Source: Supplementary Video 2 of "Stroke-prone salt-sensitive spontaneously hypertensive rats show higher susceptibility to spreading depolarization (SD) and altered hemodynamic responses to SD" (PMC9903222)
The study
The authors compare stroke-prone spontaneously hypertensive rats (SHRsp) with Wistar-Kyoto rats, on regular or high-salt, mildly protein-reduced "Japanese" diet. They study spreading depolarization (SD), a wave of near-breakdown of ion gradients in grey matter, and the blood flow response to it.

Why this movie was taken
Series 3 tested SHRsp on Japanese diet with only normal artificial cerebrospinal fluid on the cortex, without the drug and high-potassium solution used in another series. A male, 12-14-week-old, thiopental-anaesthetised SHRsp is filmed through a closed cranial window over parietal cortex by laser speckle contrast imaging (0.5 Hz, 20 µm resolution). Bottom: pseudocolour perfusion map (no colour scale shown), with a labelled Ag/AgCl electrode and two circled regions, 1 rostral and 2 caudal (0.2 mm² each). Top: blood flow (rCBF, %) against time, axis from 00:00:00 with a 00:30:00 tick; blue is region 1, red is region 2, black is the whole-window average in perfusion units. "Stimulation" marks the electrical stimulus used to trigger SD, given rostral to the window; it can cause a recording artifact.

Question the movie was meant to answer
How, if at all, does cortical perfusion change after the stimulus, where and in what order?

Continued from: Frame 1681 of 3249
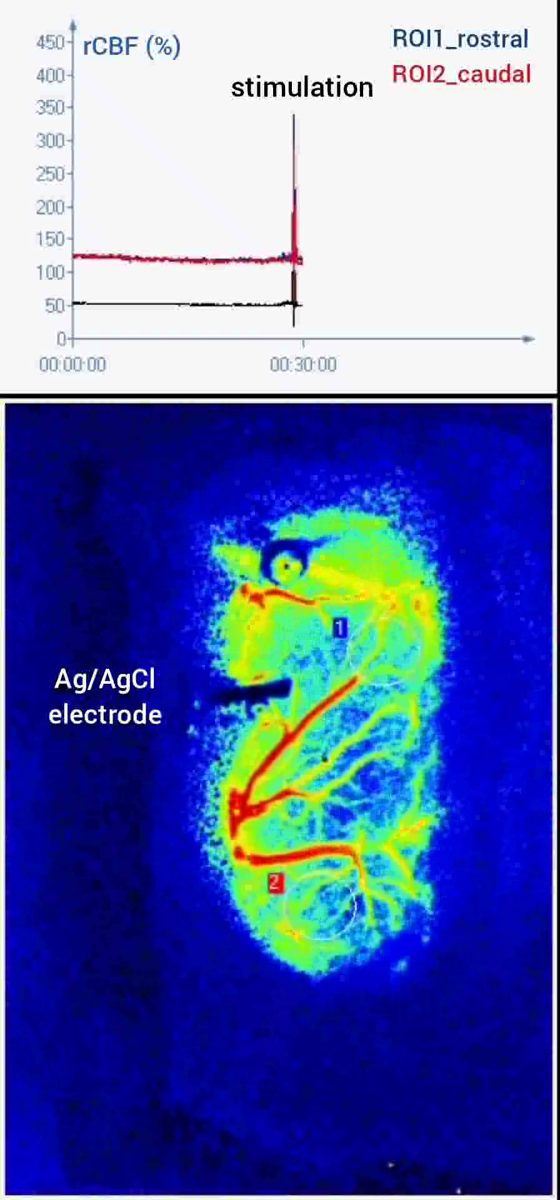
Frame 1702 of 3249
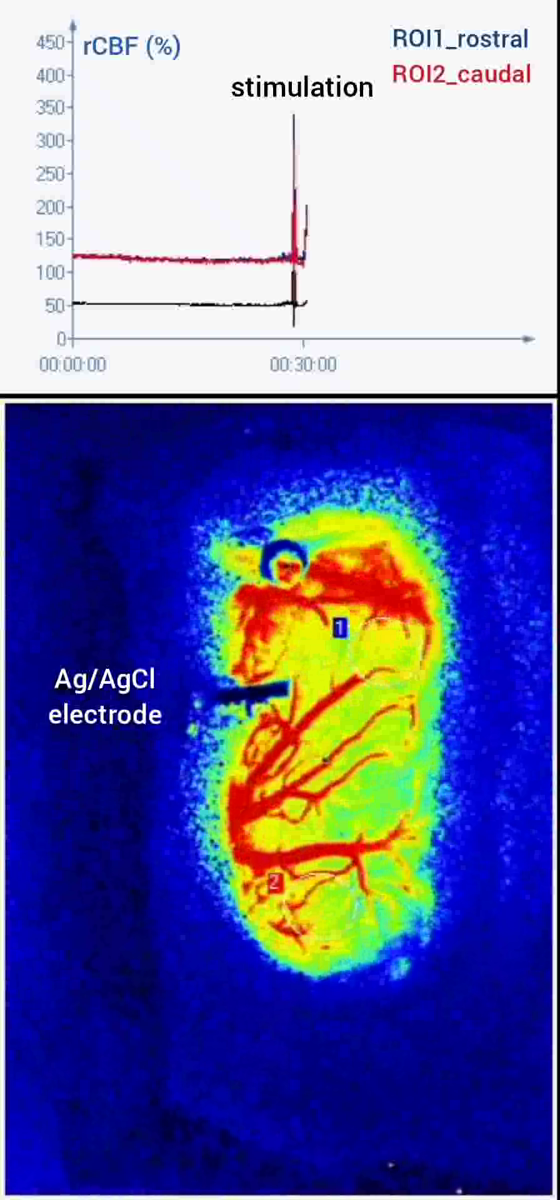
The cortex now mounts a strong hyperemia over almost the whole window, probably an early part of its flow response to an SD triggered by the stimulus. Over about 20 seconds, just after the 30-minute tick, both regional traces climb together from about 110–125% to nearly 200%, region 2 no later than region 1. The rise builds steadily, unlike the stimulation spikes.

The rostral edge leads by several seconds and brightens most, but the trunks, the tissue on the side where they converge and much of region 2 follow almost at once; the parenchyma near the finer branches toward the opposite margin lags by roughly another 10–20 seconds. Crossing some 3 mm in that time is too fast for the SD itself, which travels at 2–9 mm/min in other work (PMC13005767). Arteriolar dilation conducted along the pial tree ahead of the depolarization would fit. A blood pressure rise could contribute, although the rostral lead and the lagging margin argue against pressure alone. The signal far outside the cortex barely changes, so this is not another artifact.

The shallow slip in midcortex and region 2 reverses at once, so it did not grow into ischemia. The trunks look wider, but saturated signal could mimic dilation.

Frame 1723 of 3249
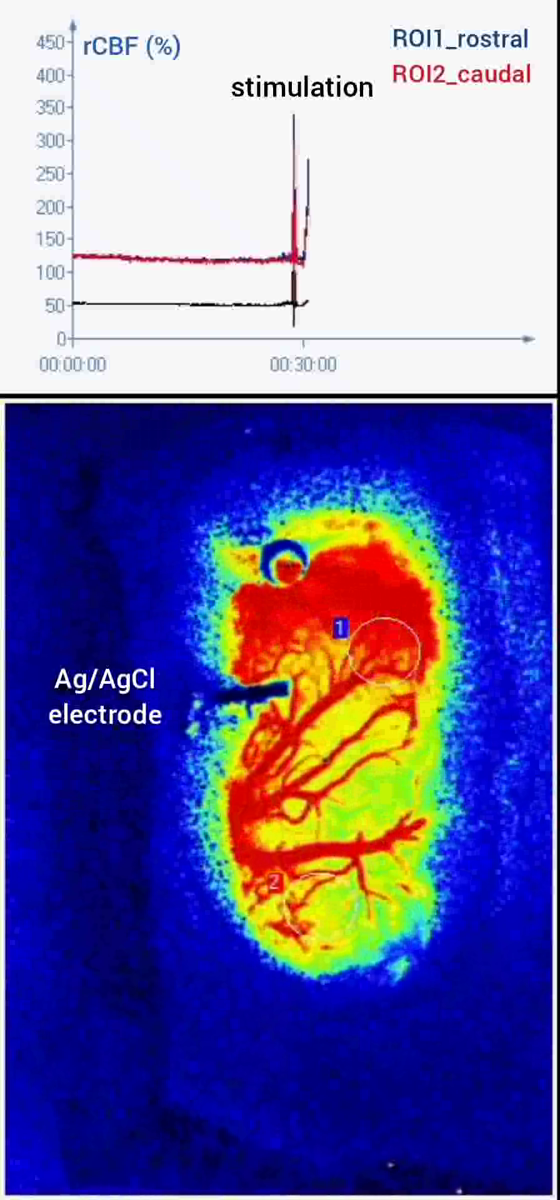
The cortex now adds a second, slower hyperemia to the shared early rise: a dense high-flow front that makes an SD ignited rostrally by the stimulus the most likely cause. Over about 20 seconds, very high perfusion fills the rostral tissue and then sweeps caudally through the parenchyma of region 1. Region 1 climbs on to about 270%, while region 2 levels off near 200%, and the two regions now separate. The front crosses most of region 1's 0.5 mm width in this time and travels at roughly 2 mm/min, near the low end of SD speeds in other work (PMC13005767). A systemic pressure rise would not travel like this.

Fine vessels in region 1 stand out before the surrounding parenchyma brightens, and the midcortical background also rises. Dilation conducted along arterioles, or draining veins carrying extra flow, could explain this lead. No band of low flow precedes the front, so potassium and other released mediators are probably producing net dilation here, despite the hypertension and diet.

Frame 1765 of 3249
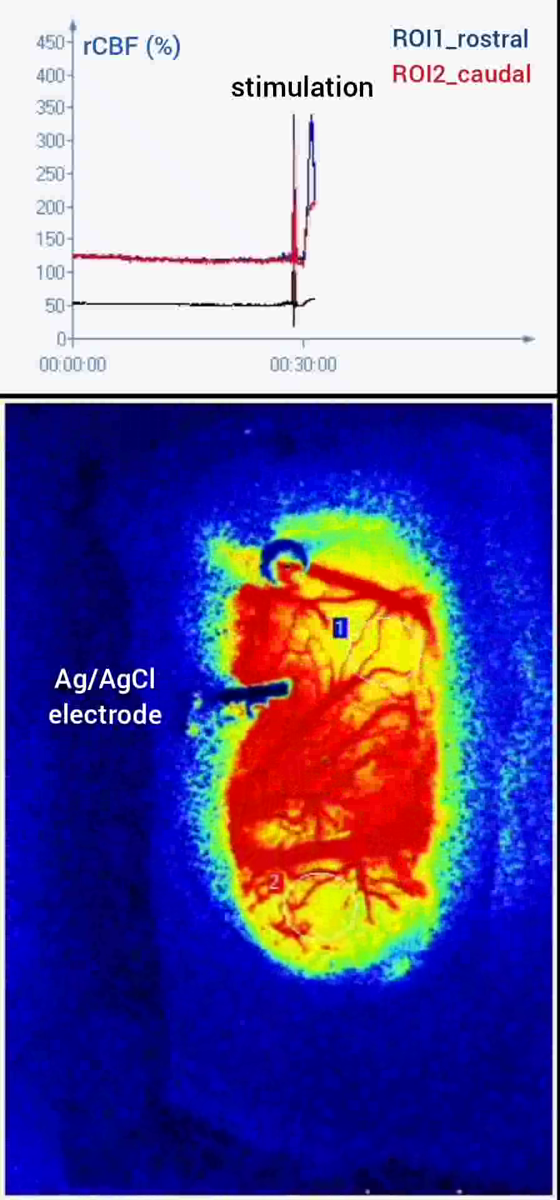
The cortex now carries the hyperemia as a moving band with a caudal front and a rostral tail, as expected if SD is passing through. In about 45 seconds the front advances from region 1 to the caudal trunk, just over 1 mm or roughly 1.5–2 mm/min. It is oblique: the margin opposite the trunk convergence fills first, leaving a pocket near the convergence until last.

Region 1 peaks near 340%, possibly a ceiling because the stimulus spike stops at the same height. Its parenchyma then falls to about 200%, still well above baseline, while its pial branches stay distinct. Tissue behind the front has probably begun repolarizing as Na⁺/K⁺-ATPases and astrocytes clear potassium, letting dilator drive fade, though flow alone cannot show this.

Region 2 holds a shoulder near 200–210% throughout, waiting for the dense band to arrive. Its two-step response separates an early component shared across the cortex, perhaps conducted arteriolar dilation with some pressure rise or scattered light, from the local one carried by the band. I see no low-flow band ahead, so inverse coupling is not evident here.

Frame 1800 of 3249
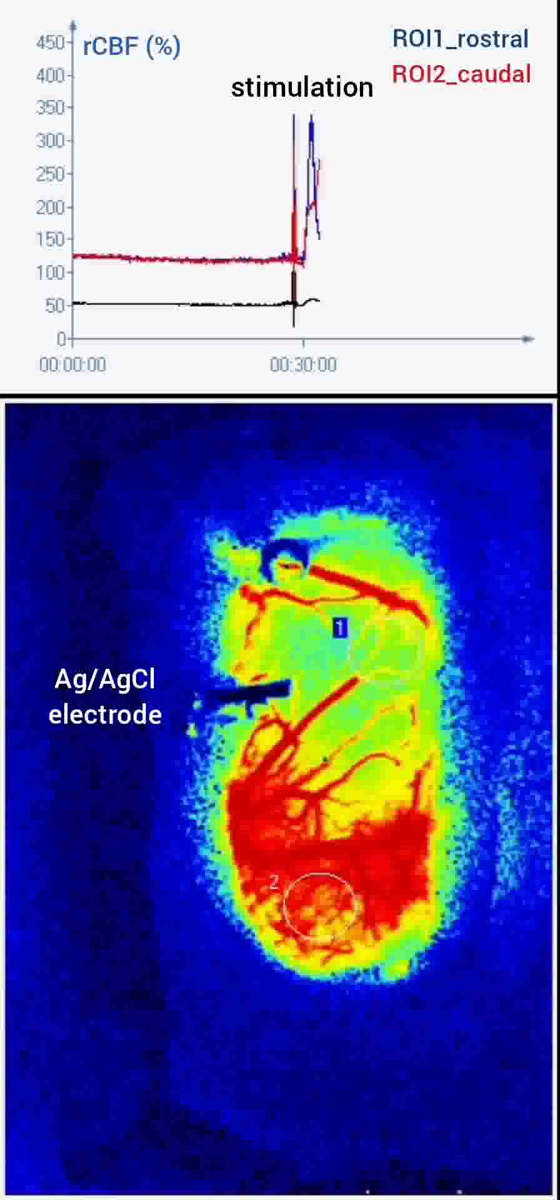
The hyperemic wave has now reached region 2 while region 1 recovers, giving the rostral-to-caudal order expected if a single SD is crossing the window. Over about 40 seconds, the dense high-flow band crosses the caudal trunk and enters region 2, first from the margin opposite the trunk convergence. Region 2 climbs from its shoulder near 200% to about 270%. That second rise fits local arteriolar dilation as the depolarization arrives, added to the earlier, possibly conducted component.

Behind the band, parenchymal flow falls in the same caudal sequence, and the tail moves at roughly 1–2 mm/min, similar to the front. Region 1 drops to about 150%, and its fine vessels fade before the pial trunks do. Arteriolar tone is probably returning as potassium is cleared, though constrictor mediators could also contribute. Region 1 remains above its 115–120% baseline, so it does not yet show the oligemia that often follows SD in other work. The opposing regional changes leave the whole-window average nearly level, near 60 units.

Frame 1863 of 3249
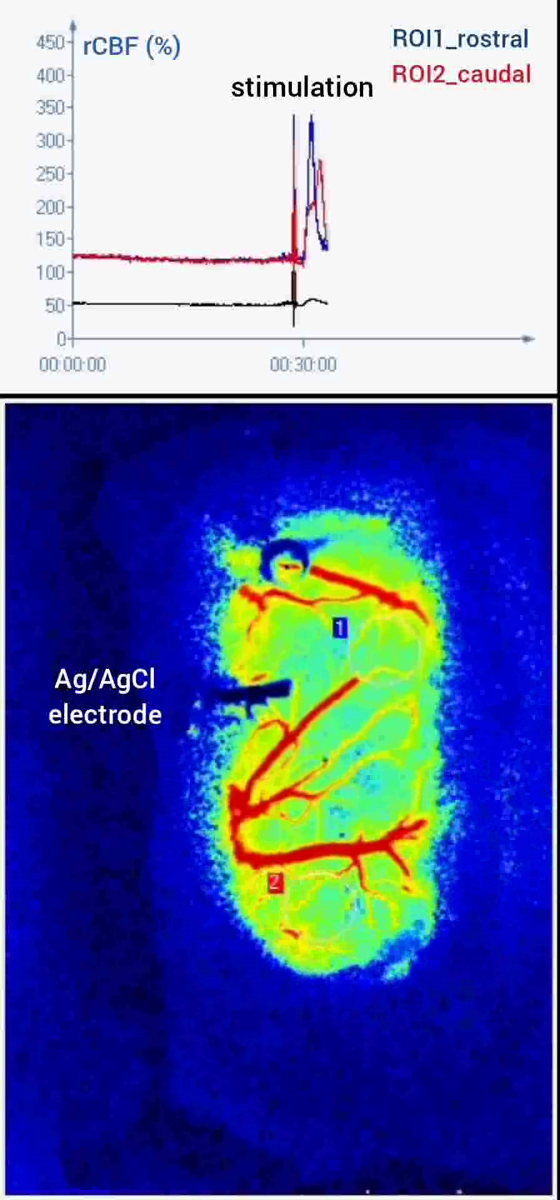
The hyperemic wave has now left the cortex under view, and arteriolar tone is probably recovering in both regions after a single SD. Over about a minute, region 2 peaks near 270% and falls to roughly 135–140%, steeply at first and then more slowly, joining region 1, which has nearly levelled off. Tissue beside the caudal trunk and toward the margin opposite the trunk convergence clears first, while fine vessels on the convergence side keep high flow longest, so the tail is oblique like the front. The whole-window average falls back to just above 50 units.

Region 2's peak is lower than region 1's, and its parenchyma never fills as evenly; weaker local dilation or the already raised flow there could explain this. Both regions show a brief, predominantly hyperemic response; the shallow slip in region 2 just before it was only a few percent, which argues against inverse coupling. Midcortex and the caudal corner now look dull only beside what has passed: like nearly all the parenchyma they still run about 10–30% above their pre-stimulus flow, so oligemia has not begun.

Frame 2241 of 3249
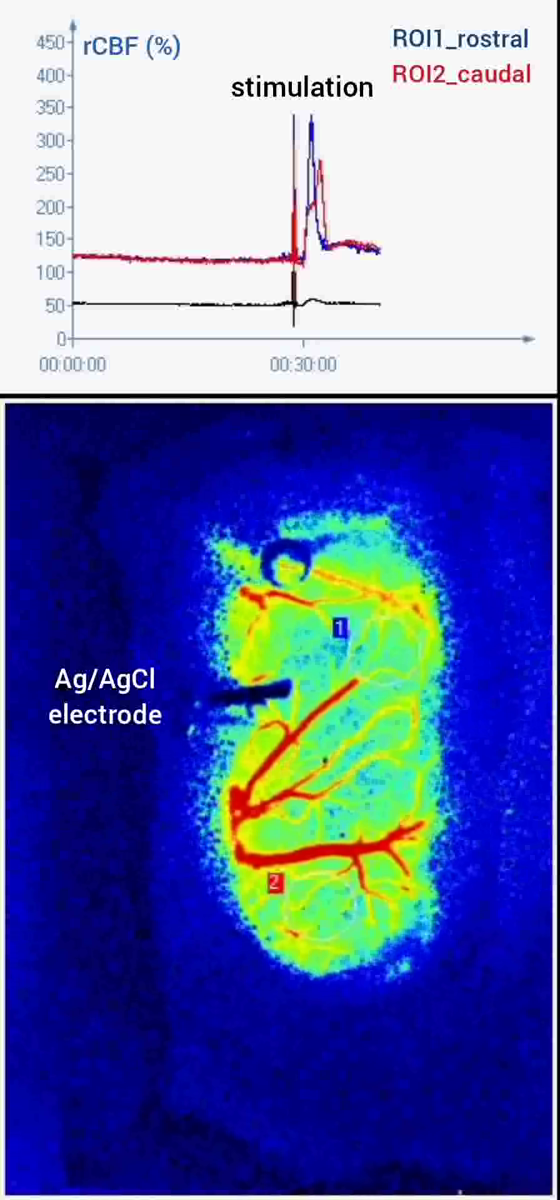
The cortex does not fall straight back to rest after the SD but holds a mild, shared hyperemia. Over about seven minutes both regions rise slightly from roughly 135–140% to 140–150%, then ease to about 130%, region 1 slightly below region 2, while the whole-window average stays near 50 units. No new front appears, so a second SD is unlikely. Residual arteriolar dilation, perhaps from lingering vasoactive mediators or metabolic recovery, could sustain this flow, but a slow pressure or CO₂ change could also contribute.

The midcortical parenchyma brightens again before dimming, following the same course as the regions, and it stays above its pre-stimulus flow. Neither region has fallen below its 115–120% baseline, so no oligemia has set in.

The rostral pial trunk beside region 1 progressively loses peak flow, including its segment seen inside the ring, while the caudal trunks hold theirs. This may be that vessel relaxing from the SD-linked flow it gained earlier, or regaining tone; a local focus change is less likely but possible.

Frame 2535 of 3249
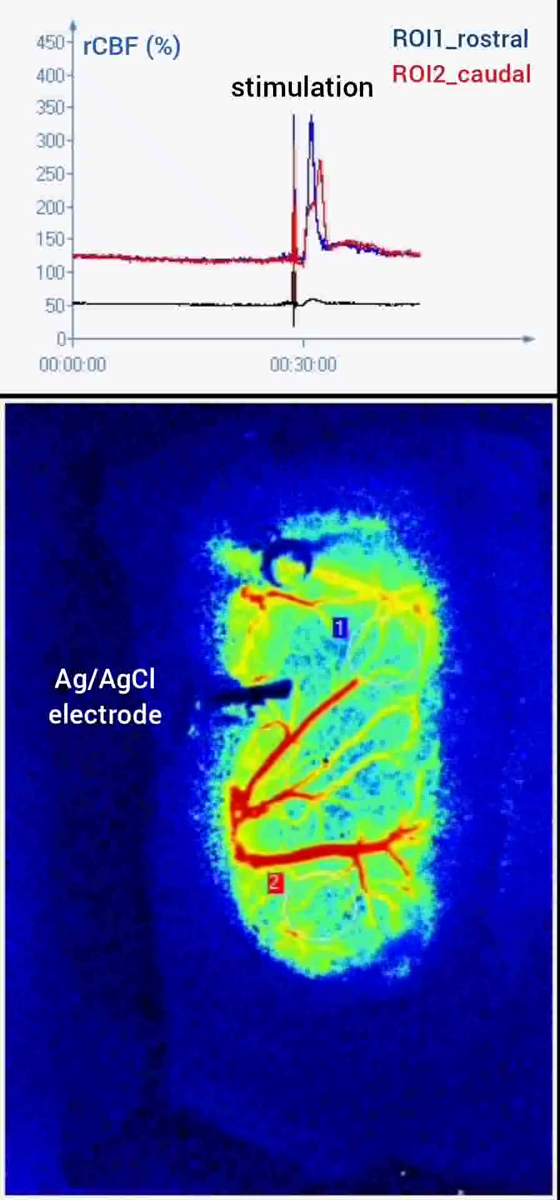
The cortex is settling toward its resting flow, and the mild hyperemia left after the SD is nearly gone. Over about five minutes, to roughly 45 minutes on the trace, both regions ease from about 130% to 125–127% and flatten, while the whole-window average stays near 50 units. Region 1 no longer runs clearly below region 2. Arterioles across the window have probably regained most of their resting tone as residual dilator influence fades, although a shared change in blood pressure or CO₂ could do the same.

The midcortical parenchyma dims slightly, and the rostral pial trunk and the far branches of the caudal trunk lose peak flow, while the caudal trunk's main length holds its width. These vessels are returning to about their pre-stimulus state or a little below it, which fits declining flow, though the movie cannot separate vessel relaxation from renewed constriction.

Some sixteen minutes after the stimulus, neither region has fallen below its 115–120% pre-stimulus level. The lasting oligemia common after SD in other work is therefore not evident so far, and no new front suggests a second wave.

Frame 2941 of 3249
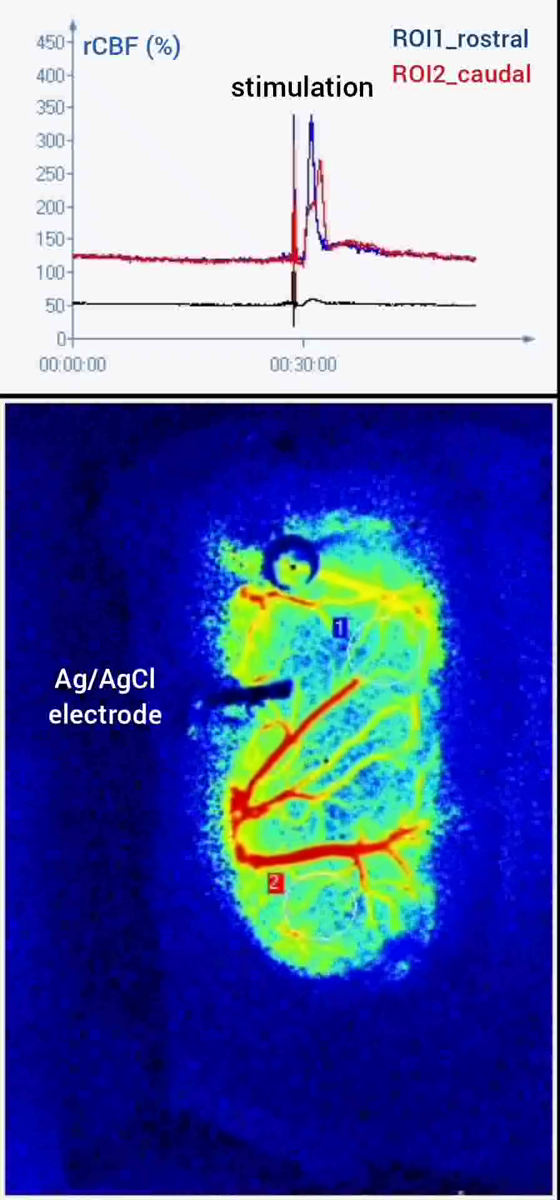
The cortex has returned nearly to its resting flow about 23 minutes after the stimulus, so the after-hyperemia has largely resolved. Over roughly seven minutes both regions ease together from 125–127% to about 120%, at the top of their 115–120% pre-stimulus range. The midcortical parenchyma dims in patches while the large pial trunks keep their course and high flow.

This slow, shared decline fits arterioles regaining tone as residual dilator and metabolic drive fades, although a systemic drift like that before the stimulus could contribute. The midcortical dimming is not matched by a fall below baseline in either region, so I would not call it oligemia. With no new front, the response still looks like one SD with hyperemic coupling and no sustained flow deficit.

The ring over the rostral pial trunk changes shape, probably a bubble or similar obstruction, so the flow loss I read inside it earlier may be partly optical.

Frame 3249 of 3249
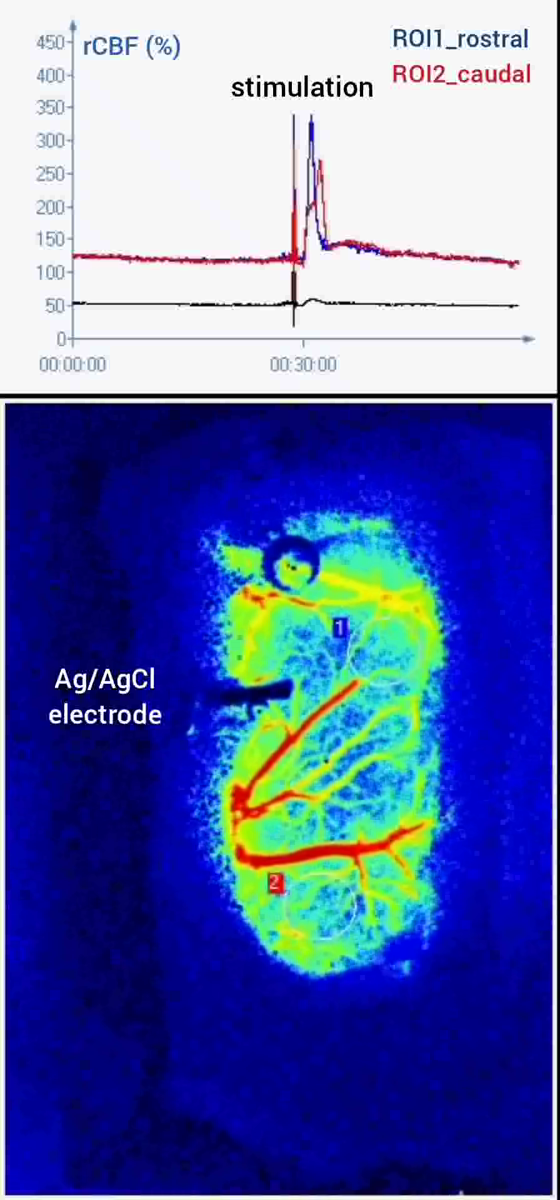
The cortex ends the recording with the after-hyperemia gone and perfusion at or just below its pre-stimulus level, about 29 minutes after the stimulus. Over the last six minutes or so both regions ease together from about 120% to roughly 113–115%, with a small jittery dip at the very end. The parenchyma over much of the window reads a few percent, at most about 8%, below its pre-stimulus flow, while the pial trunks largely keep their width and the whole-window average stays near 50 units.

Arterioles have probably regained full tone, perhaps slightly more. A mild late oligemia is possible, but in normally perfused rat cortex flow can fall to about 65% after an SD (PMC6856663), and this dip is far smaller. A shared systemic drift like the one before the stimulus could produce it, and some of the surroundings outside the cortex lose a similar fraction, so instrument drift is possible too.

In this animal the most likely sequence is therefore one SD entering rostrally, a fast shared rise in flow, a dense hyperemic band crossing region 1 and then region 2, a mild after-hyperemia, and recovery. Only a broad slip of up to about a tenth preceded the wave caudally, so this SHRsp shows no inverse coupling with only normal fluid on the cortex.

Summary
Cortical neurons and astrocytes need blood flow to power the pumps that hold their ion gradients, and arterioles adjust that flow. Both regions rested near 125%, drifting to 115–120% by about 23 minutes. Just before the stimulus, at roughly 28–29 minutes, the rostral trace became unsettled and one caudal pial trunk lost flow. The abrupt spikes at the stimulus were probably artifact. Midcortex and region 2 then slipped by about 6–10%. From about 30 minutes flow rose in two steps. A fast shared rise took both regions to about 200% within some 20 seconds, too quick for SD and perhaps conducted along pial vessels. Then a dense hyperemic band moved caudally at about 2 mm/min, the behaviour expected if an SD depolarizes tissue and its mediators dilate arterioles. Region 1 peaked near 340% at about 31 minutes, possibly a ceiling; region 2 held a shoulder near 200% and peaked near 270% at about 32 minutes. By 33 minutes both were near 135–140%, probably as potassium was cleared and tone returned. A mild shared hyperemia of 140–150% followed at about 36 minutes, fading to 125–127% by 45 minutes and 113–115% at the end, near 58 minutes.

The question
Perfusion rises strongly but transiently, to roughly 2.9 times the pre-stimulus level in region 1 and 2.3 times in region 2. The order depends on the component. The first rise starts at the rostral edge but reaches both regions almost together, region 2 no later than region 1 (frames 1681–1702). The dense band is clearly rostral to caudal, with peaks about a minute apart: frames 1723–1863 show it entering, crossing and leaving, and frame 1800 shows region 1 recovering while region 2 climbs. No low-flow band ran ahead of the front, and the slip before it was shallow and brief, so inverse coupling is not evident. Attributing the response to SD is only partly settled, because no electrode potential is shown. The artifact could hide early changes, and one animal cannot establish a group effect.

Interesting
1. Region 2 reached about 200% in step with region 1, about a minute before the dense band arrived. Dilation may have been conducted along vessel walls ahead of the depolarization. I am sure of the two steps, less of the cause of the first; scattered light or blood pressure could contribute. Record local DC potential, arteriolar diameter and arterial pressure together, then interrupt endothelial conduction.

2. The caudal pial trunk lost most of its flow signal before the stimulus and regained it along its base as the hyperemia began, while the diagonal trunk kept its own and the tissue did not shift. Local constriction, compression or rerouted drainage could do this, and it may have contributed to the caudal slip. I am fairly sure of the event, unsure of the cause. Identify arteries and veins and image vessel diameter directly.

3. Both regions held a second, milder hyperemia for minutes, with at most a few percent late deficit rather than the oligemia to about 65% reported in normally perfused rat cortex (PMC6856663). Lingering dilators could cause this, or oligemia may be blunted in this animal. My confidence is low, because systemic or instrument drift is possible. Repeat with pressure and CO₂ monitoring, sham stimulation and matched Wistar-Kyoto rats.

